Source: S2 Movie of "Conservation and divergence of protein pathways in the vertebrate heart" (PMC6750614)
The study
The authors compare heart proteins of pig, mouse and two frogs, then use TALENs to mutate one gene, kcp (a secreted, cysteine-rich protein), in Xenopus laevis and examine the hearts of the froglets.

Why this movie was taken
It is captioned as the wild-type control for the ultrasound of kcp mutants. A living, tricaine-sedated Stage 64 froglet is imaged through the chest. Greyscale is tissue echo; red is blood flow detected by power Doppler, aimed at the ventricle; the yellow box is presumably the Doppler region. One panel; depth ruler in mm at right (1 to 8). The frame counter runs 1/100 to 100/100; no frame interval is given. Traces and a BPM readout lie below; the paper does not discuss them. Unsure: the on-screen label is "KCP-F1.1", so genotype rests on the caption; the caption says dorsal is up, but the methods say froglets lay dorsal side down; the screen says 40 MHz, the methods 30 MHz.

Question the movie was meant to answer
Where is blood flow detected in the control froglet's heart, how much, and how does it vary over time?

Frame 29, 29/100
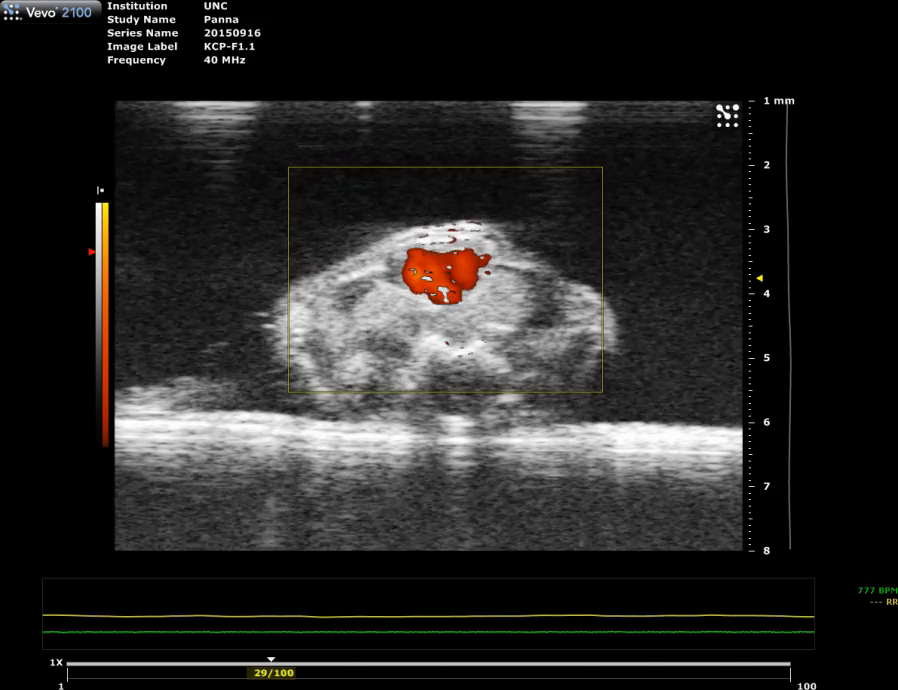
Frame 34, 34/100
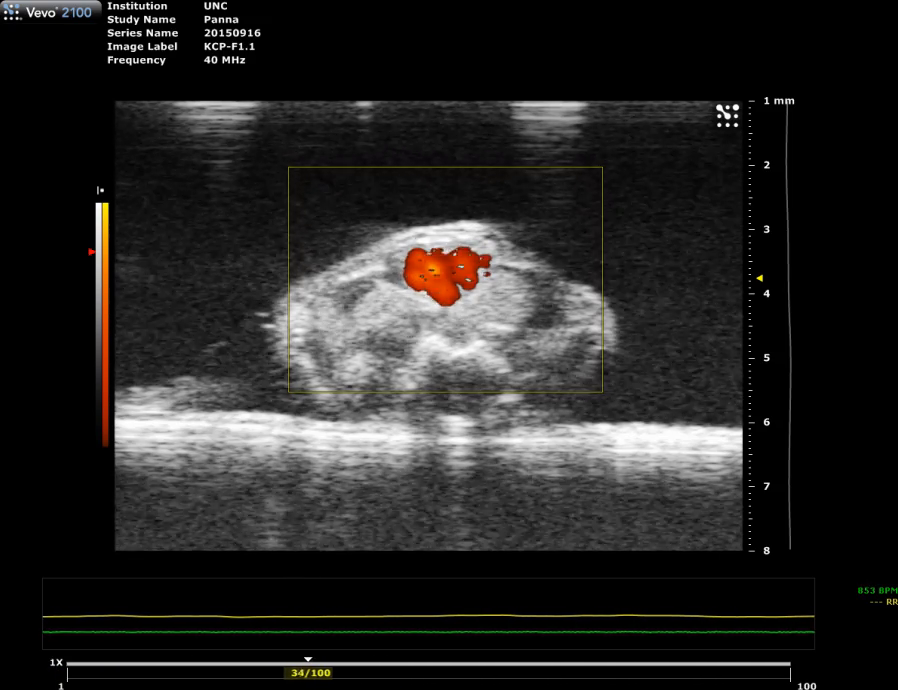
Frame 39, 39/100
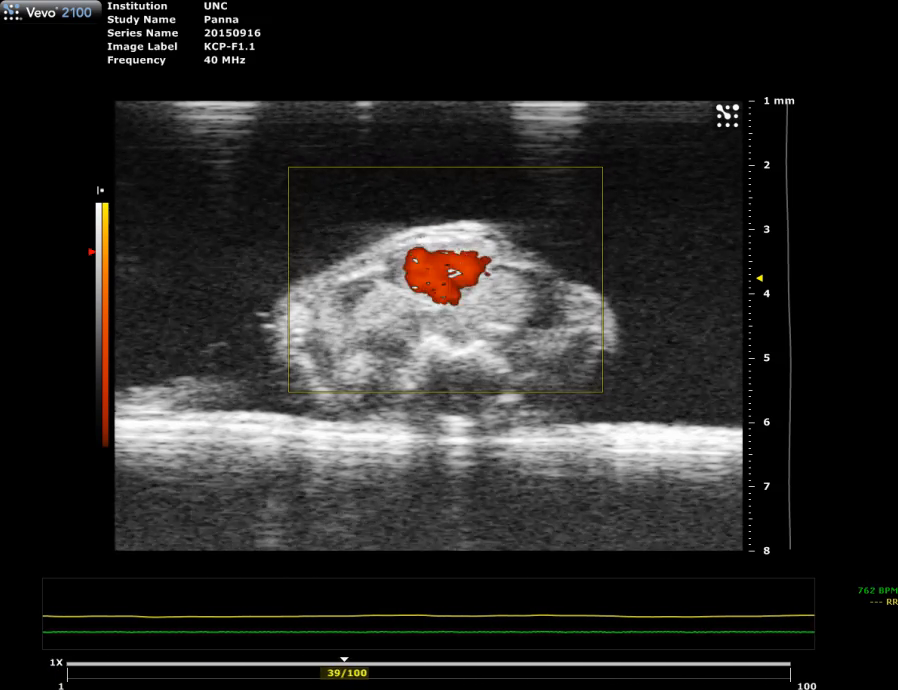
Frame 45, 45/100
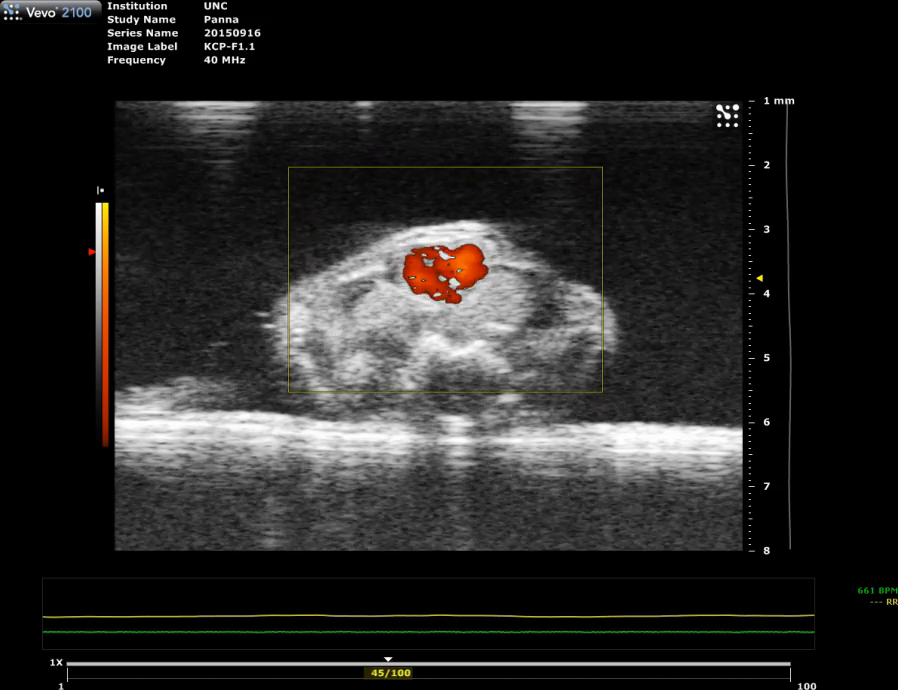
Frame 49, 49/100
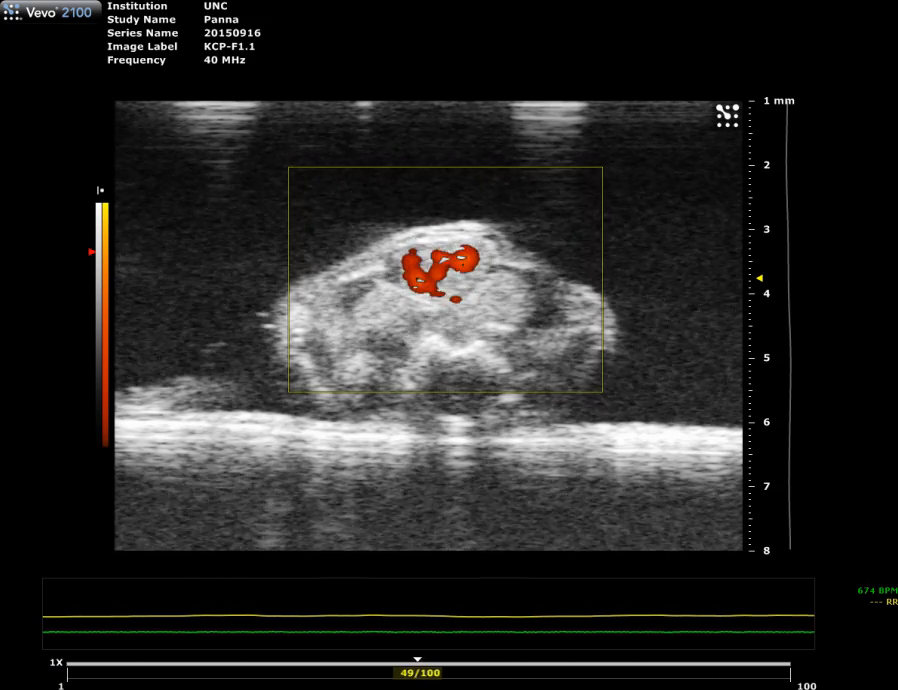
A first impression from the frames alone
One central silence is missing, and the rhythm resumes in step, as if one ventricular beat failed or was hidden. Frames show: central silences near 15-17, 46-51, 64-68, 82-85 and from 99. The one expected near 32-35 is absent, and the refill-to-refill gap of about 34 frames is close to twice the usual 16-18. Flow stays broad through the gap. Established: a beat that is not conducted to the ventricle, while the pacemaker keeps time, gives an interval near two cycles, and tricaine blocks sodium channels and can depress conduction. Inference: one isolated blocked or very weak ventricular beat is possible in a captioned wild-type control, which would matter as a baseline for mutants. Main alternatives: the motion signal at 28-31 marks a breath that masked the silence, or the silence is only a threshold effect. One event cannot decide.

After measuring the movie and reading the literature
Control froglet heart appears to skip one beat
In one ultrasound clip of one anaesthetised control froglet, one expected pause in heart flow is missing (1 event) and the surrounding tissue does not show the usual contraction pattern either, but without an ECG the cause is unknown.

A regularly beating heart should repeat its flow pattern each cycle. In this froglet the coloured flow collapses at frames 17, 49, 68 and 85. With a period near 17 frames, five collapses were due in that span and four are seen; the one expected near frame 33 is missing. The central pixels that empty at the other four stay at least 88% filled from frame 22 to 44, and a higher colour threshold uncovers nothing.

A brief flash on skin and backbone at frames 28-32 might have painted over a normal beat. I therefore measured only tissue that is never coloured. A template of the collapsed state, built without the frames being tested, scores below zero at frames 31-37 in nine of nine settings and lower than at all four collapses. The margin is thin in the slow-detrending settings, and the template rises early before the frame-49 collapse, so it is supporting rather than decisive evidence. The flash has nearly gone by frame 33, and the scrolling trace shows no cut in the gap. I conclude that one contraction was absent or very weak, about 80% likely. The next beat has the largest flow area and longest collapse of the clip, as extra filling would give; that is inference from one event.

The cause is untested. Left and lower tissue moves at frames 35-36, close to schedule, at 0.34-0.70 of its normal size, while the right-hand tissue is at its stillest. I first read this as an atrium keeping time while the ventricle failed. A further test came out against that reading: the movement resembles normal post-beat motion (correlation 0.49) no more than the ordinary interval at 24-28 does (0.56), and partly resembles the flash (0.42). Blocked conduction therefore stands at about 30%, level with a pacemaker or reflex pause, with a weak beat and masking behind. The chambers are not identified and there is no ECG.

None of the five other movies shows such a gap, but each holds few cycles, and the only other transverse Doppler view is a mutant.

The passages, figure and supplements examined say nothing about rhythm; Fig 6D compares one still per genotype. In this clip flow area ranges from about 1,990 to 3,720 pixels, so a single still is a weak measure here. Missed beats in frog hearts go back to Luciani's 1873 isolated-heart work. What is left as new is one unexplained case in one living, sedated froglet.

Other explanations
1. Pacemaker pause or reflex slowing linked to a twitch or breath at 28-32: about 30%. For: the flash directly precedes the missing silence. Against: the gap is near two cycles by chance.
2. A weak, partial or early beat near 28-36: about 20%. For: reduced motion peaking at 35-36 in left and lower tiles, high Doppler power at frame 33. Against: no flow silence at all.
3. Normal beat masked by motion clutter or display persistence: about 15%. For: the flash raises Doppler power. Against: the flash has nearly gone by 33-35 and greyscale outside the colour also lacks the pattern.
4. Threshold or editing fault: about 5%. Against: higher thresholds and continuous trace scrolling.

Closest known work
Nearest, PMC11604727 (opened passages): recounts Luciani's 1873 group beating, now Wenckebach second-degree AV block, in an isolated frog heart. Same: missed beats in a frog heart. Differs, and what is left as new: one unexplained missed contraction in vivo in a sedated Xenopus froglet captioned wild type.
PMC9770357 (opened passages): Doppler-audible heart rate in adult Xenopus laevis after 5-10 g/L MS-222; rate and arrest only, higher doses, no dropped beats in the passages read.
PMC2291041 (opened passages): MS-222 depresses zebrafish embryo wall motion and, at higher dose, rate; no block in the passages read.
PMC13498993 (opened passages): tricaine reduced caffeine-induced arrhythmia in zebrafish embryos, which speaks against assuming tricaine caused this event.
PMC13570341 (not opened, abstract opening only): contrast ultrasound of shunting in anaesthetised Xenopus laevis.

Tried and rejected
Scheduled left-side motion as proof of an atrial beat: rejected, since the map at 24-28 resembles normal beats as well or better (0.56 against 0.49). Doppler power peaks near 11, 33, 46, 63, 78 and 94: the 33 peak is confounded by the flash. Rigid phase correlation: at most 0.16 px, no cardiac rhythm. Self-similarity and principal components: dominated by slow drift. Left-hand template alone: too noisy, reaching 0.13 at frame 26 and 0.40 at frame 44; lower-tissue template shows a hump of 0.14 at frame 37 against 0.27-0.50 at silences. Brightness of the dark pocket left of the flow: no clear cycle. On-screen BPM (674-815) and flat green trace: not believable as heart rate. S4 red area: includes static colour, so tissue motion was used.

